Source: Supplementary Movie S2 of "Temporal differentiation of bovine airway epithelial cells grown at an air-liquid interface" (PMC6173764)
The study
The authors take bronchial epithelial cells from the lungs of freshly slaughtered cattle, grow them on porous membrane inserts, then expose the upper surface to air while feeding from below (air-liquid interface, ALI). They follow the cultures for 42 days after ALI and compare them with the original bronchial tissue, looking at structure, cell types, barrier, cilia and mucus.

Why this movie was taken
It is a functional test of the surface of a living culture at day 21 post-ALI. Blue-dyed polystyrene microspheres, 3 µm in diameter, were added and filmed by bright-field on a Leica DMi1 inverted microscope. It is a single view of primary cells, with no fluorescent marker and no drug treatment. The only added colour is the blue dye of the beads; the paper does not identify the yellow-brown areas or larger dark clumps. No clock or scale bar is shown and the frame interval is not stated; bead diameter gives a rough scale.

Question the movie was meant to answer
Is there any motion at the culture surface, and what, if anything, happens to the microspheres over time and in different parts of the field?

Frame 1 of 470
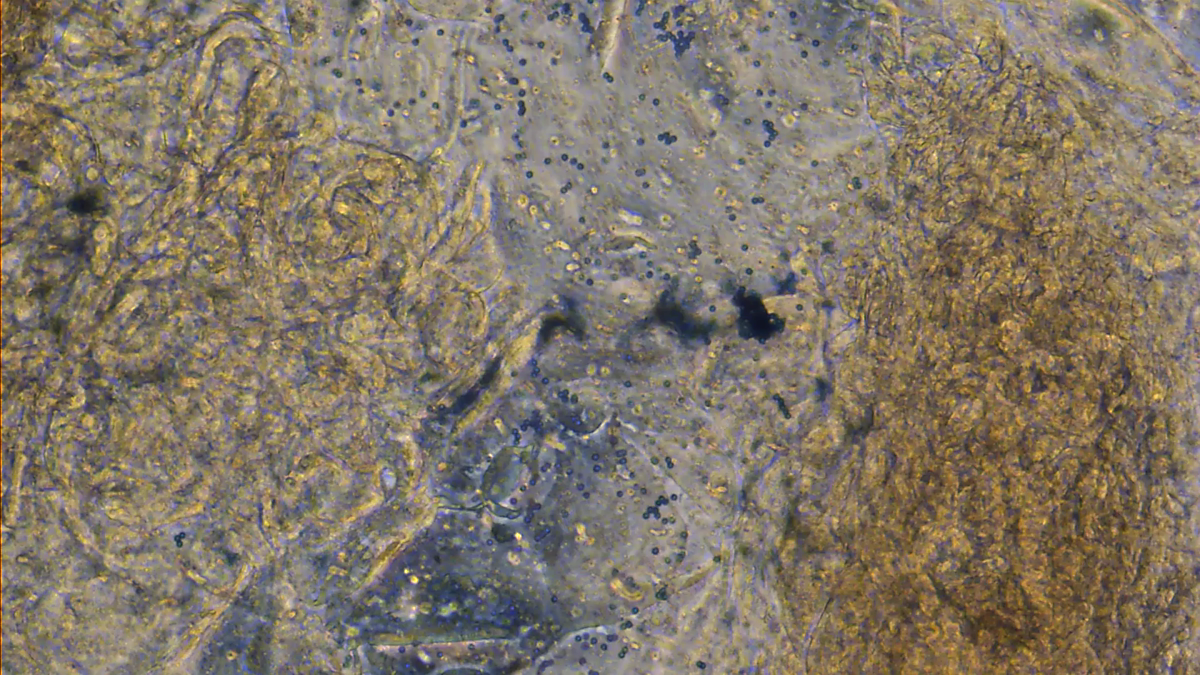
This is a bovine bronchial epithelium rebuilt on a porous membrane, fed from below and exposed to air above for 21 days. In airway cultures like this, basal cells renew the layer, secretory cells release mucins, and multiciliated cells carry motile cilia that beat in a thin watery layer beneath the mucus. When neighbouring cilia beat in coordination, they drive fluid and mucus along the surface, carrying trapped particles: mucociliary clearance. The inert 3 µm microspheres have no motility of their own, so sustained, directed travel would report flow, probably cilia-driven, whereas jitter or stillness would suggest local agitation, weak beating or adhesion.

At the start, the epithelium is uneven. Thick, folded, densely textured regions flank a smoother, more transparent zone where most visible beads lie, singly, in short chains or in small groups. The thick regions may be multilayered cells or retained mucus; beads may be scarce there because they were swept off, never settled, or are hidden by the dense, out-of-focus material. Bead-sized outlines fringe the sharpest dark clump in the smooth zone, so it is probably aggregated beads, perhaps bound by mucus. Individual cilia are not resolved, and one frame cannot show whether anything is moving.

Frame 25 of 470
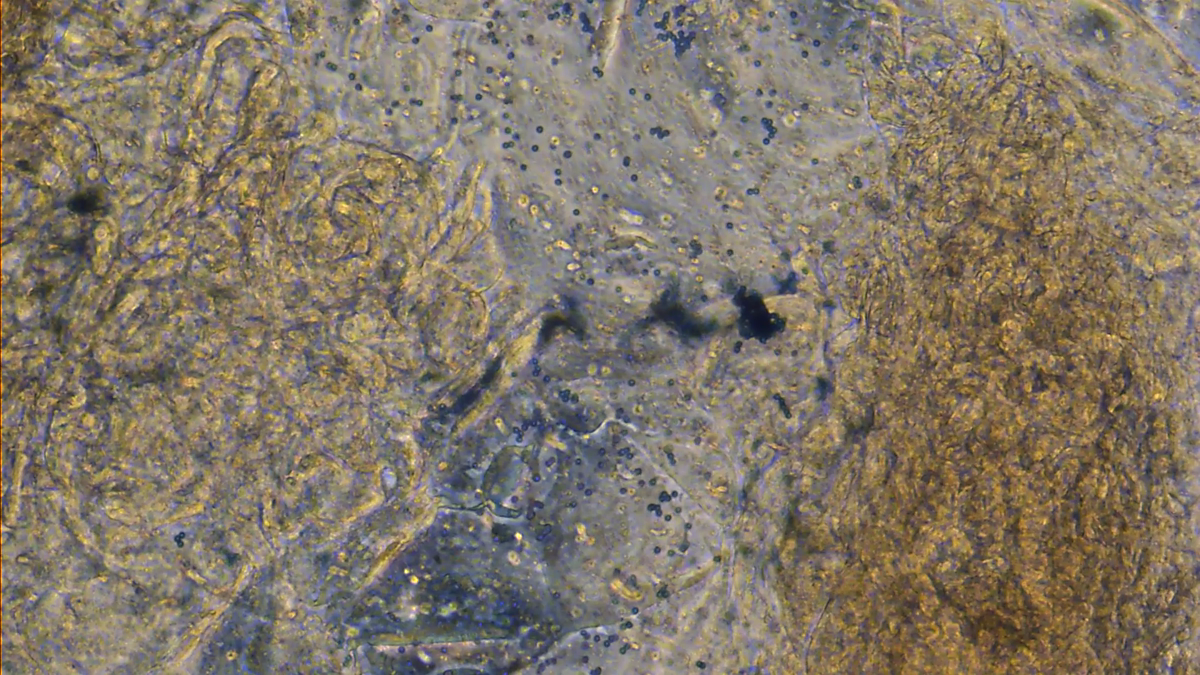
The culture surface is already moving fluid in an organised way. Below the dark clumps, loose beads drift toward the sharpest clump and the right-hand thick region; above the clumps, beads drift away toward the left-hand folds, typically by about two bead diameters. The two streams join at the sharpest clump: a pair travels up to its lower right edge and then turns sharply left beneath it, moving several times faster than beads elsewhere. The folded epithelium, the clumps and the short chain beside the right-hand thick region hold still, so drift of the whole preparation cannot explain this.

Brownian motion would not give separate beads shared headings. Ciliated cells probably drive the flow, with mucus or adhesion holding the beads that stay. A residual current from adding the beads could contribute, and without the frame interval the speed in real time is unknown.

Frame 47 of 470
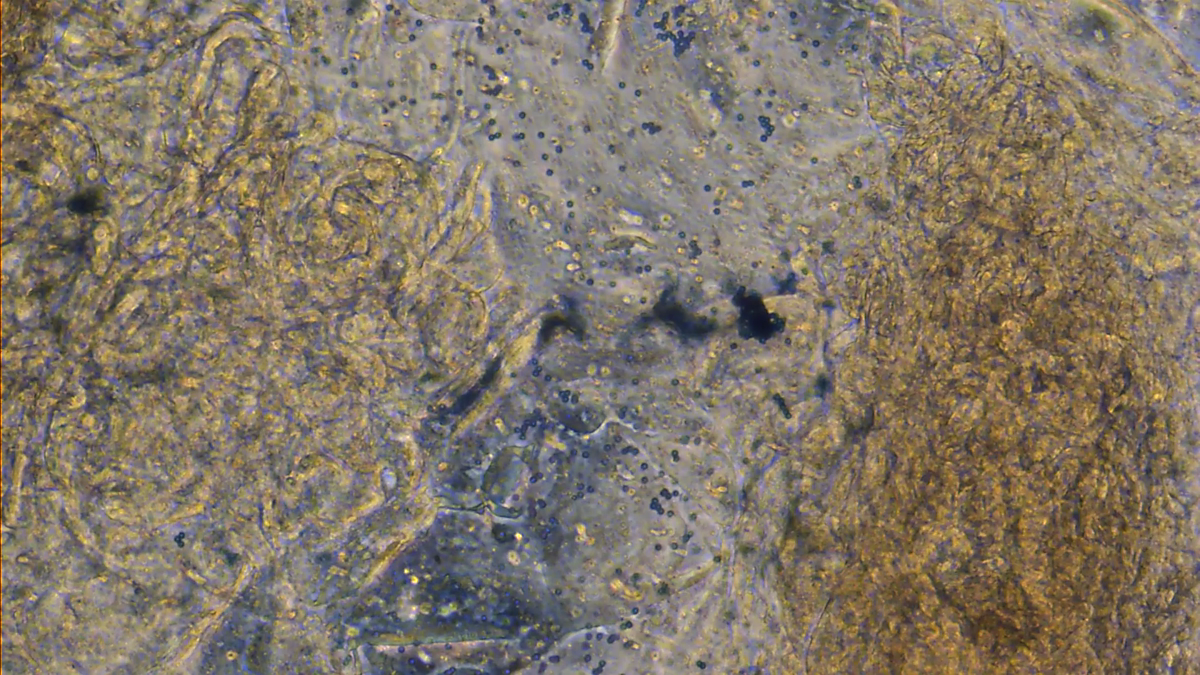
The stream below the dark clumps is feeding the one above. Single beads reach the lower right of the sharpest clump, swing quickly around its right flank and come out above it, while the pair seen turning left slides on beneath it. The clump therefore sits where the flow is focused, and beads divide around it.

Above, the compact cluster and loose singles move one to two bead diameters toward the left-hand folds; farther below, mobile beads creep about one diameter toward the clump. The cluster stays together as it moves, so its beads are probably bound to each other. A larger group hardly moves, and the short chain and the clumps stay fixed, probably held by mucus or adhesion.

In water, a free 3 µm bead would typically need about 15 seconds to diffuse its own diameter, but diffusion would not steer separate beads along one curved path. Focused flow fits cilia beating near the clump, though a current squeezed through a gap would also speed up.

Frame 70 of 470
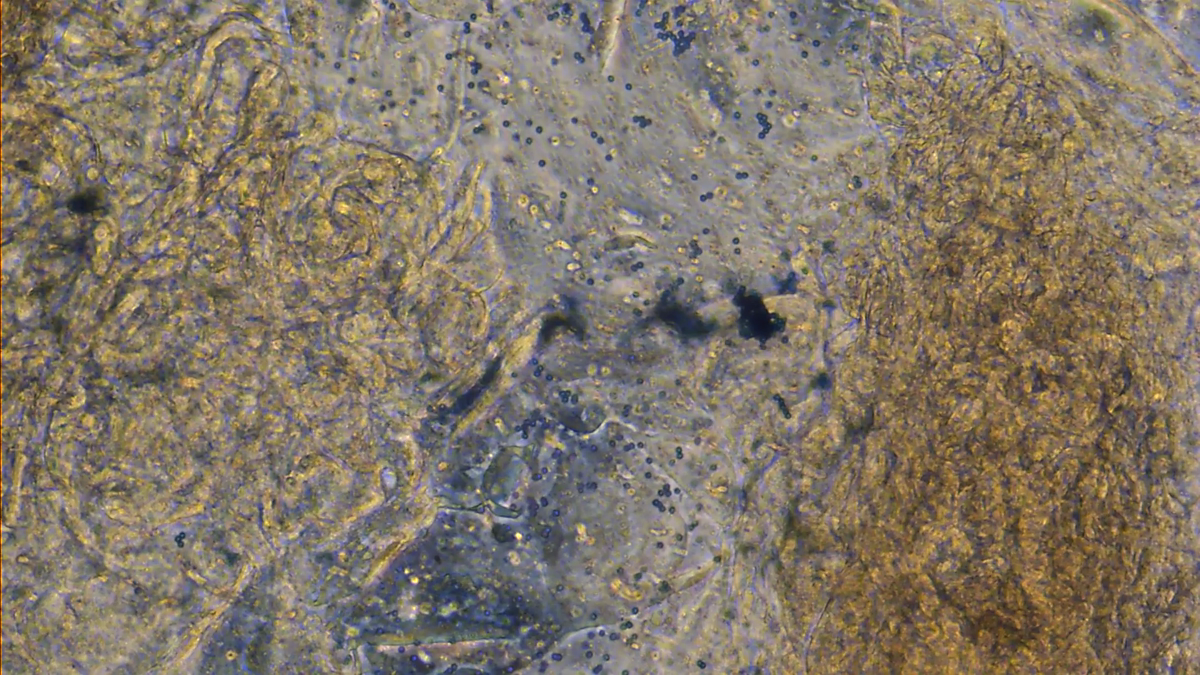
A steady directional flow now clearly links the two sides of the dark clumps. Beads below converge on the lower right of the sharpest clump, where they speed up; one rounds its right flank and emerges above, while another turns left beneath it. Above the clumps, the beads slow and fan out toward the left-hand folds, where loose singles advance about two bead diameters and the compact cluster about one and a half, without turning back.

Slow approach, fast passage and slow spreading are what a narrowed stream would show. A small patch of beating cilia at the narrowing could pull fluid in and push it out, but a passive current through a gap between ridges would also accelerate there. The larger group above creeps by about half a diameter, perhaps dragging on mucus or cells, while the chain, the clumps and the epithelium hold still, so moving and held beads lie close together.

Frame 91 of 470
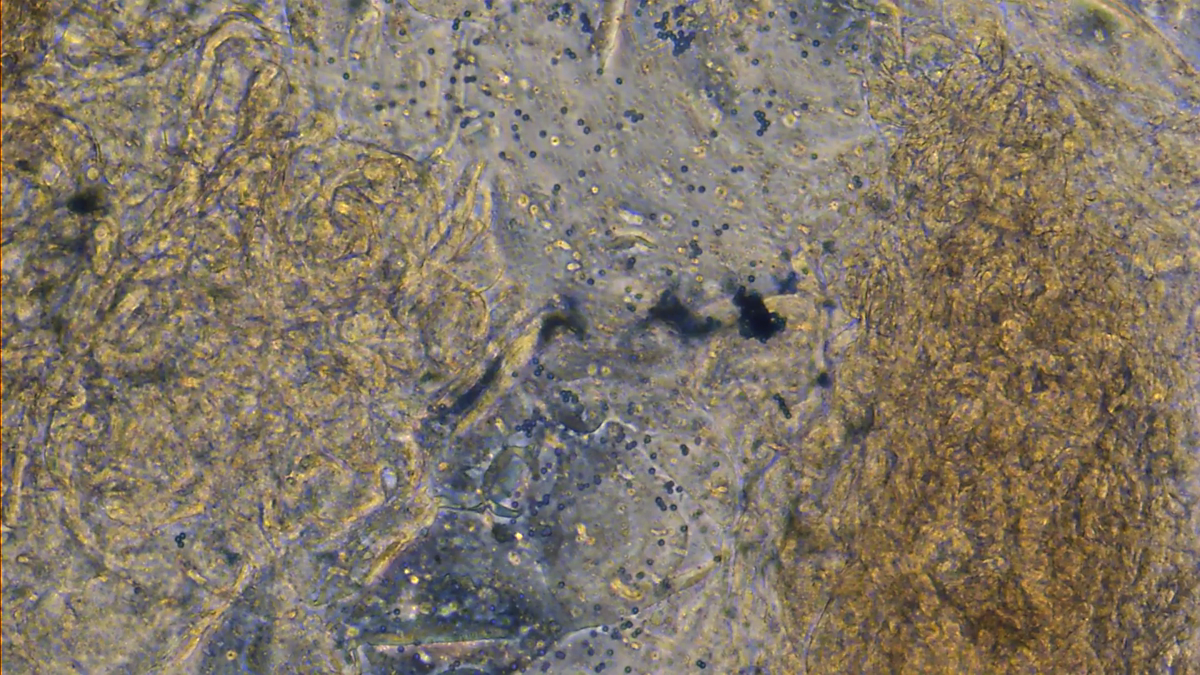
The stream around the sharpest clump carries two beads through in succession. Both round its right flank and reach the zone above within about ten frames, keeping close together, then slow as they spread away. Others turn left beneath the clump toward the gap beside the blurred clump. Loose beads above advance about two bead diameters toward the left-hand folds, while mobile beads farther below cover slightly less than one.

At its fastest, beside the clump, the flow moves beads at roughly four times the speed seen above it. A shared layer of fluid or thin mucus is probably carrying them, because separate beads follow the same curved route. Cilia near the clump are a likely drive, but a passive current narrowed there remains possible.

The chain, the dense group highest in the zone and the small group just above the clumps stay put, probably stuck to cells or mucus. The larger group creeps the same way by about half a diameter.

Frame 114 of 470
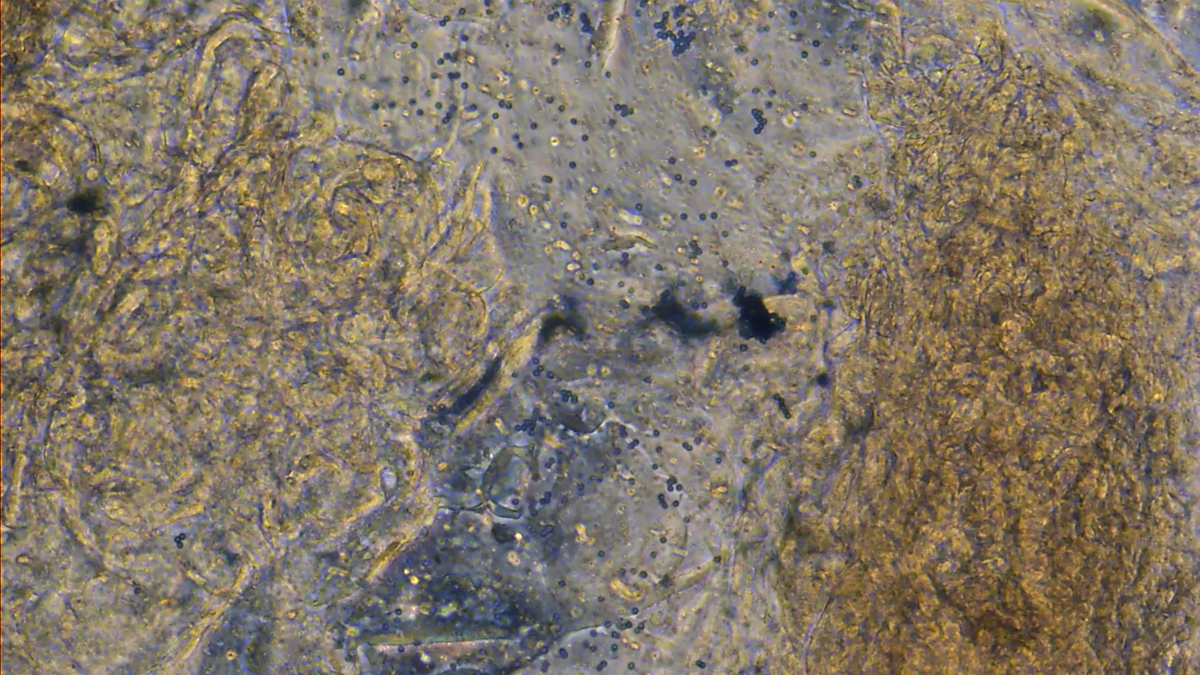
The flow still gathers beads at the sharpest clump and releases them above it along two branches. One bead slides left beneath the clump, two others drift slowly out between it and the blurred clump, and the two that rounded its right flank earlier now move away above, much more slowly than they passed it. Well-separated singles farther on advance about two bead diameters toward the left-hand folds, and the compact cluster about one and a half, so beads with no visible link share the motion.

The pace shows no sign of fading. A current left over from bead addition should be damped quickly in a thin film, so steady travel mildly favours a continuing drive. Cilia at the surface are the likely source, although evaporation or slow levelling of the liquid could also sustain it.

The larger group creeps by less than half a diameter, and the chain, the clumps and the small group above them stay anchored, so transport and trapping run side by side.

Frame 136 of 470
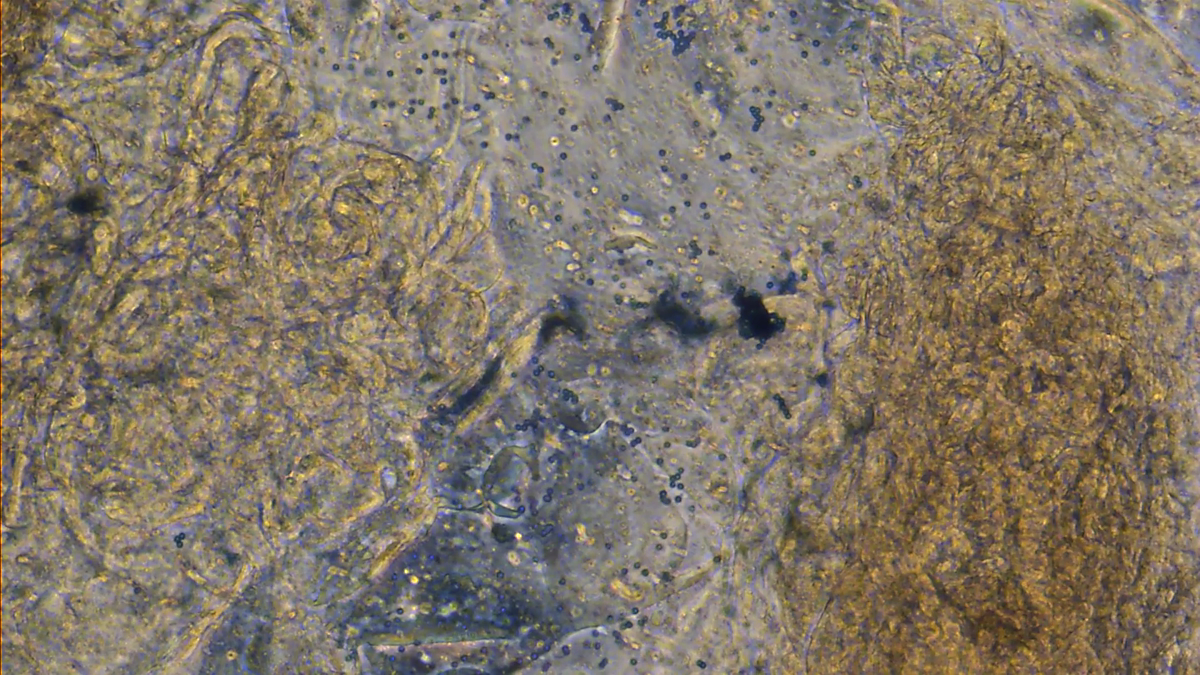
Fluid or thin mucus keeps carrying beads through the narrow stream. One rounds the right flank of the sharpest clump, and another passes farther out, along the edge of the right-hand thick region. Above the clumps, loose beads move about two bead diameters toward the left-hand folds.

Speed depends strongly on place. If playback is near real time at about 25 frames per second, mobile beads would move at roughly 3 µm per second below, 7 above and 30 beside the clump. In human bronchial cultures with strong swirls, mucus at the culture edge reached about 200 µm per second (PMC5799192), so this flow would be slow except at its focus. Such a pattern fits a few ciliated cells working near the clump, though a passive current through a narrowing remains possible.

The small group just above the clumps stays put while loose beads pass within a few diameters, so it is probably stuck to mucus or cell surface, or sits deeper.

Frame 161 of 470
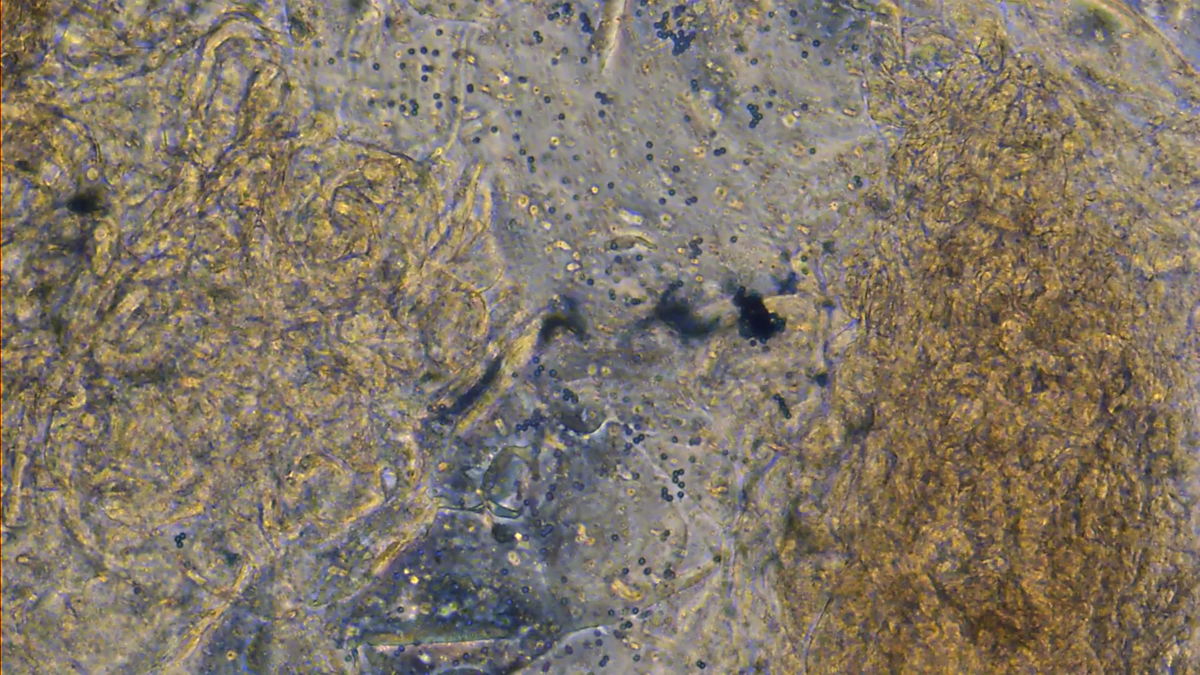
The stream past the sharpest clump continues, though fewer beads happen to be in its narrow part during this interval. One slides left beneath the clump, and one that has just rounded its right flank slows above it and turns toward the left-hand folds. Loose beads farther on cover about two bead diameters, gradually and without reversal or elastic recoil, so they behave like particles carried on a current rather than beads tugging on a stretched tether.

The larger group creeps the same way by about half a diameter, which fits an aggregate dragged slowly through mucus or over cells. Below the clumps, mobile beads creep about one diameter toward the clump, while others there keep their places, as do the small group above and the epithelium. Transport is therefore continuous but patchy: the same layer of fluid moves some beads past others that are held. Ciliary beating near the clump remains a likely drive, but a passive current is not excluded.

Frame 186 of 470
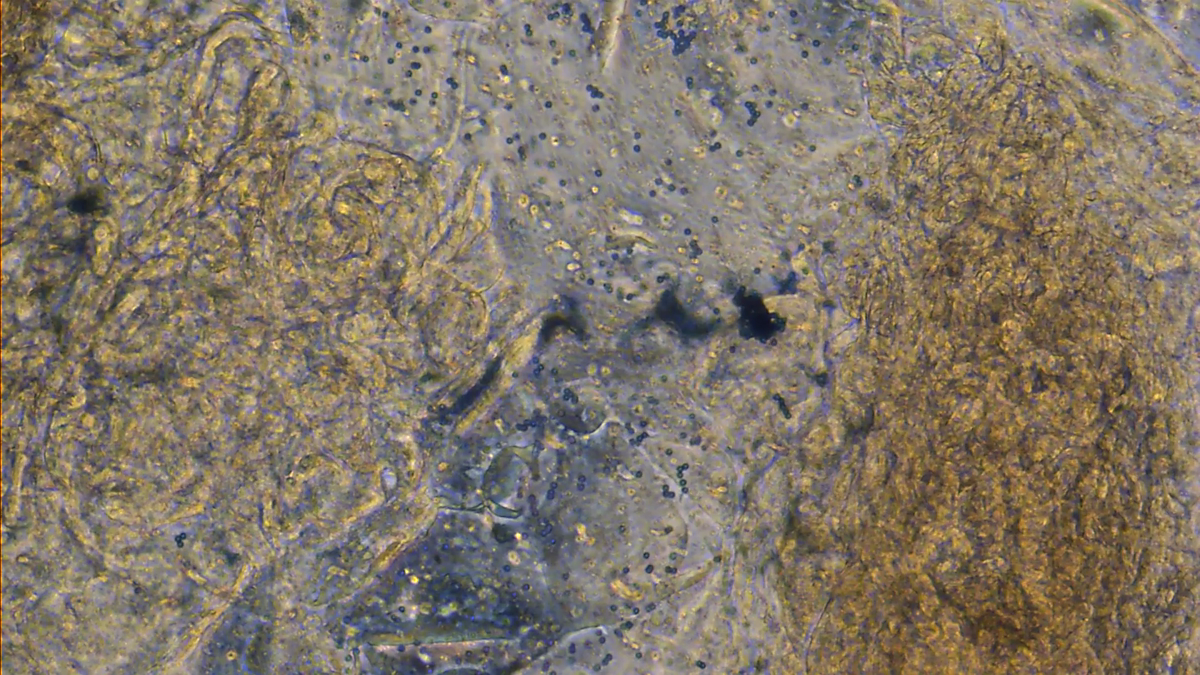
Beads keep passing the sharpest clump on both sides. One moves quickly up its right flank and appears at its upper edge before heading away, while others turn left beneath it or drift out through the gap beside the blurred clump. Above, loose singles travel about two bead diameters toward the left-hand folds, with no pause or reversal.

Although mobile beads leave any one spot, the zone does not empty. New beads arrive from below the clumps as others drift on past the folds, so the bead population is being replaced while it is swept. That is transport through the field, even though slow and narrow.

The compact cluster has now travelled about twelve bead diameters since the start, some 36 µm, or a few cell widths, while the larger group creeps at roughly a third of its pace. The small group just above the clumps, the clumps and the epithelium stay put. Ciliated cells probably drive the flow, but a passive current could still do so.

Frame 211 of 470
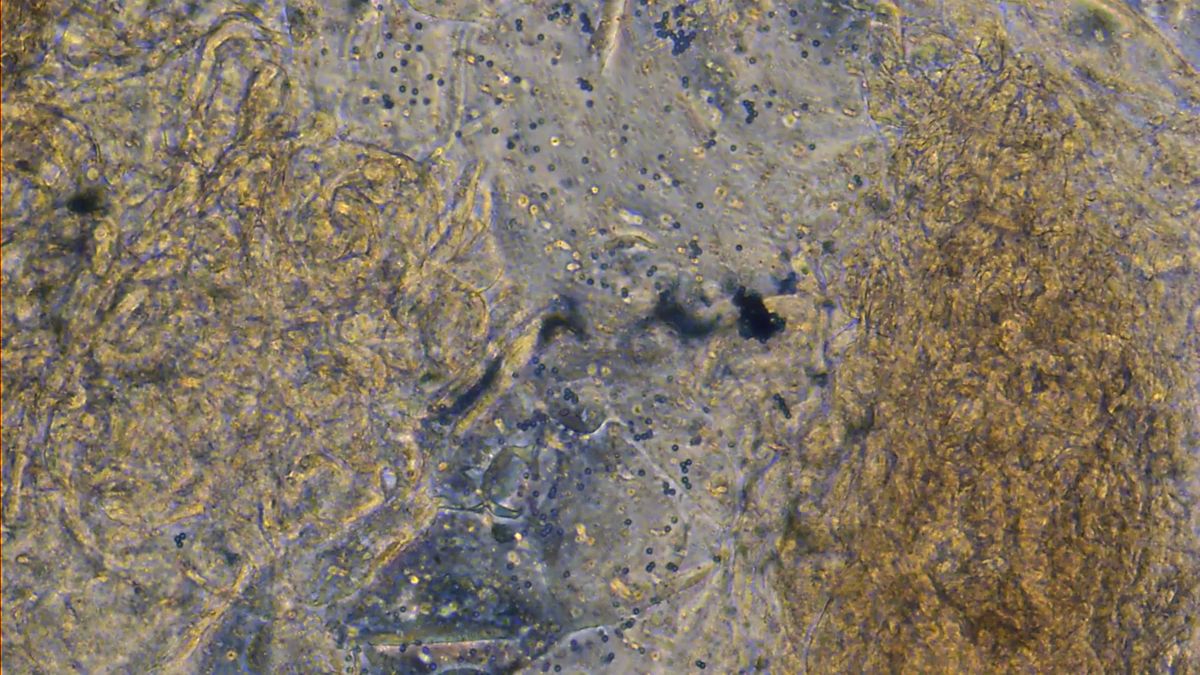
Flow around the sharpest clump continues in its two branches: one bead rounds the right flank, while two slide left beneath it and others come out between the clumps. Above, the compact cluster moves on by about one and a half to two bead diameters and nearby loose singles by about two, without a clear reversal.

The cluster nearly keeps pace with these singles. In a film with strong shear, particles at different heights would separate, so the mobile beads probably share a similar depth or ride in a thin layer moving almost as one. Cohesive mucus could do this, but so could plain fluid if the beads sit at similar heights. Cilia remain the likely drive, still unproven.

The larger group creeps by about a third of a diameter, and the clumps, the small group above them and the epithelium hold still. Below the clumps, mobile beads creep about one diameter toward the narrow stream, while others there are held.

